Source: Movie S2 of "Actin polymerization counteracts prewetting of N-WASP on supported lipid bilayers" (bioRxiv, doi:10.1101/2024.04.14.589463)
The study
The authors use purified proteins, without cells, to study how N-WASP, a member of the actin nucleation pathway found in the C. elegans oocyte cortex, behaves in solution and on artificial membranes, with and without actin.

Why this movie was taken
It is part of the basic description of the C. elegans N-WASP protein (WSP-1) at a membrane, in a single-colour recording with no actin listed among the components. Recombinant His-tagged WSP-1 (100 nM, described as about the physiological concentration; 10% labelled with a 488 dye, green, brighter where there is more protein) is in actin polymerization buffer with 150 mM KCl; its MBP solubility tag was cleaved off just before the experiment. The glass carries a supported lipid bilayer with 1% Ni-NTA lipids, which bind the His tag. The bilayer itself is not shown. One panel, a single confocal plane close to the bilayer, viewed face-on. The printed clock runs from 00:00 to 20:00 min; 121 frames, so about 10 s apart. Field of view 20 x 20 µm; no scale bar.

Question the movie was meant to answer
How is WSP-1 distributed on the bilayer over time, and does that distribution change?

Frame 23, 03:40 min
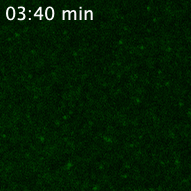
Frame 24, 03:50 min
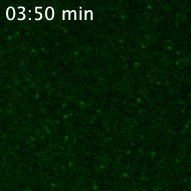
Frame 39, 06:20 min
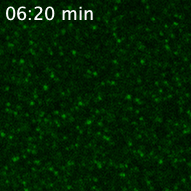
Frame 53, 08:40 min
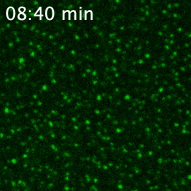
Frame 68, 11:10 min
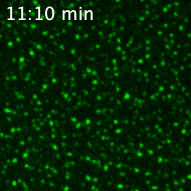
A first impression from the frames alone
Layer overshoot: the dilute WSP-1 layer ends lower than it was when clusters first nucleated. Frames and earlier measurements: clusters appear at about 03:20-03:40, the layer between them keeps rising until about 06:40, then drains nearly to its starting level while clusters brighten and total signal is flat from about 11 min. So late clusters persist above a layer that is probably thinner than the one in which they first formed. Established: nucleated phase separation needs supersaturation to start, then relaxes to a lower saturation density. Inference: WSP-1 may show a nucleation barrier and hysteresis, with a very low saturation density on the membrane, instead of simple concentration-proportional clustering. Bleaching or depletion of labelled protein above the membrane could lower the layer too.

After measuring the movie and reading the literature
Protein layer drains as its membrane droplets grow
The thin protein layer on the membrane builds up past the level at which droplets first become visible, then drains well below it while 278 of 283 established droplets persist; whether this reflects a barrier to forming droplets is untested.

First, what could not be shown. No movie lowers the layer until clusters dissolve, so hysteresis is untested, and the test of a nucleation threshold that could be run came out against a simple one. The overshoot itself is real.

WSP-1 sticks to the bilayer as a dim layer before gathering into clusters. In one set of pixels never near a cluster, signal rises from 19.9 to 27.6 at visible onset (frame 21), peaks near 30.2 around frame 36, and ends at 19.6. The end is below onset in 16 of 16 tiles. Drift is at most one pixel, clusters sharpen, and no frames repeat. A blurred modal-pixel estimate ends higher, 21.5, but still below onset.

The layer drains while clusters brighten and then hold and total signal is nearly flat. Drainage occurs in 4 of 4 actin-free time courses opened, weakly in one, none of them WSP-1 alone. Bleaching alone would need at least 1.39-fold selective loss, and in S5 at 250 and 500 nM the layer drains within minutes while the total rises. Growing clusters consuming a supersaturated layer is the best reading, inferred and not directly tested.

Does this show a barrier? Of clusters established by frame 63, 278 of 283 persisted to frame 119; 188 brightened and 52 dimmed. Births fell from 66 to 3-6 per minute-long bin as the layer fell below 22.5. But at matched density the two directions differ: 0 births at 25.7 rising against 18 at 26.0 falling; 0 at 23.3 against 8 at 23.2. Injected spots were recovered at least as well in the rising phase, so the zeros are not blindness to spots of that strength. Births thus depend on time as well as density, as expected if clusters start below resolution and take minutes to become visible. The density at visible onset then overstates the density of formation, which weakens the first reader's comparison. Clusters that formed during the recording still did so in a layer at or above the final one. Hardening, suggested by incomplete WSP-1 FRAP recovery, could also explain persistence.

The source already plots much of this: the low branch falls in Fig. 2e (250 nM human N-WASP) and Fig. 3c (mixture), and Fig. S10 shows cluster formation stopping. The published version cites a WSP-1 switch in SI Fig. S18, which was not available. What remains new is the WSP-1 layer trace below visible onset and the matched-density counts. Relaxation of supersaturation is textbook; a barrier is assumed in ZO-1 theory and slow binding proposed for LAT. Interest is modest.

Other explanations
1) No barrier, slow growth into visibility (about as likely as a barrier or more): deposition outruns the sink, early clusters lie below resolution. For: matched-density births. The overshoot alone cannot separate it. 2) Bleaching as main cause (about 5%): needs at least 1.39-fold selective loss from the layer, more with any offset, while clusters hold; S5 250 and 500 nM layers drain within minutes while total rises. Not strictly excluded in S2, since continued adsorption could mask it. 3) Bulk depletion (about 5%): authors estimate 8 of 60 µl of 100 nM protein fills all sites; multilayers could use more; may contribute. 4) Focus or pixel selection (about 2%): clusters sharpen, pixels fixed, 16 of 16 tiles agree. 5) Hardening: WSP-1 FRAP recovery is incomplete and the authors mention hardening; this alone could explain persistence. 6) Tag cleavage time: human N-WASP onset scales inversely with concentration at similar surface density, favouring density over time; not tested for WSP-1 here. 7) Crowding could lower late births; area correction reduces but does not remove it.

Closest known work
Nearest: PMC11648614 (opened), the published source. Same system; reports threshold, switch and exchange, and plots a falling low branch for human N-WASP and the mixture. Left as new: the layer trace for WSP-1 alone ending below visible onset, and the matched-density birth counts. PMC13597086 (opened, LAT model): lag from low binding probability between monomers, then arrest; a slow-growth rival; LAT is tethered, N-WASP adsorbs continuously. PMC11324514 (opened, ZO-1 prewetting): double-well surface free energy with a nucleation barrier; cells and theory. PMC13159163 (opened, condensate nucleation): rates set by supersaturation and interfacial tension; bulk, no membrane. PMC9940850 and PMC12236490: abstracts only (finite-size nucleation; FUS hysteresis by another mechanism).

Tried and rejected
First script failed on a missing module. First birth counts used a background that goes negative in late gaps; the injected-spot control failed (11, 3, 5, 1 of 30), so they are discarded. A local-background detector passed but started at frame 21 and so missed the rising phase; extended to frame 4 and repeated at a second threshold. That removed my earlier claim that births become rare once the layer is below onset: they stay substantial down to about 25 and are low only below about 22.5. No depletion halo found around clusters; optical spill limits that test. Absolute supersaturation not attempted: offset and pre-movie delay are unknown.

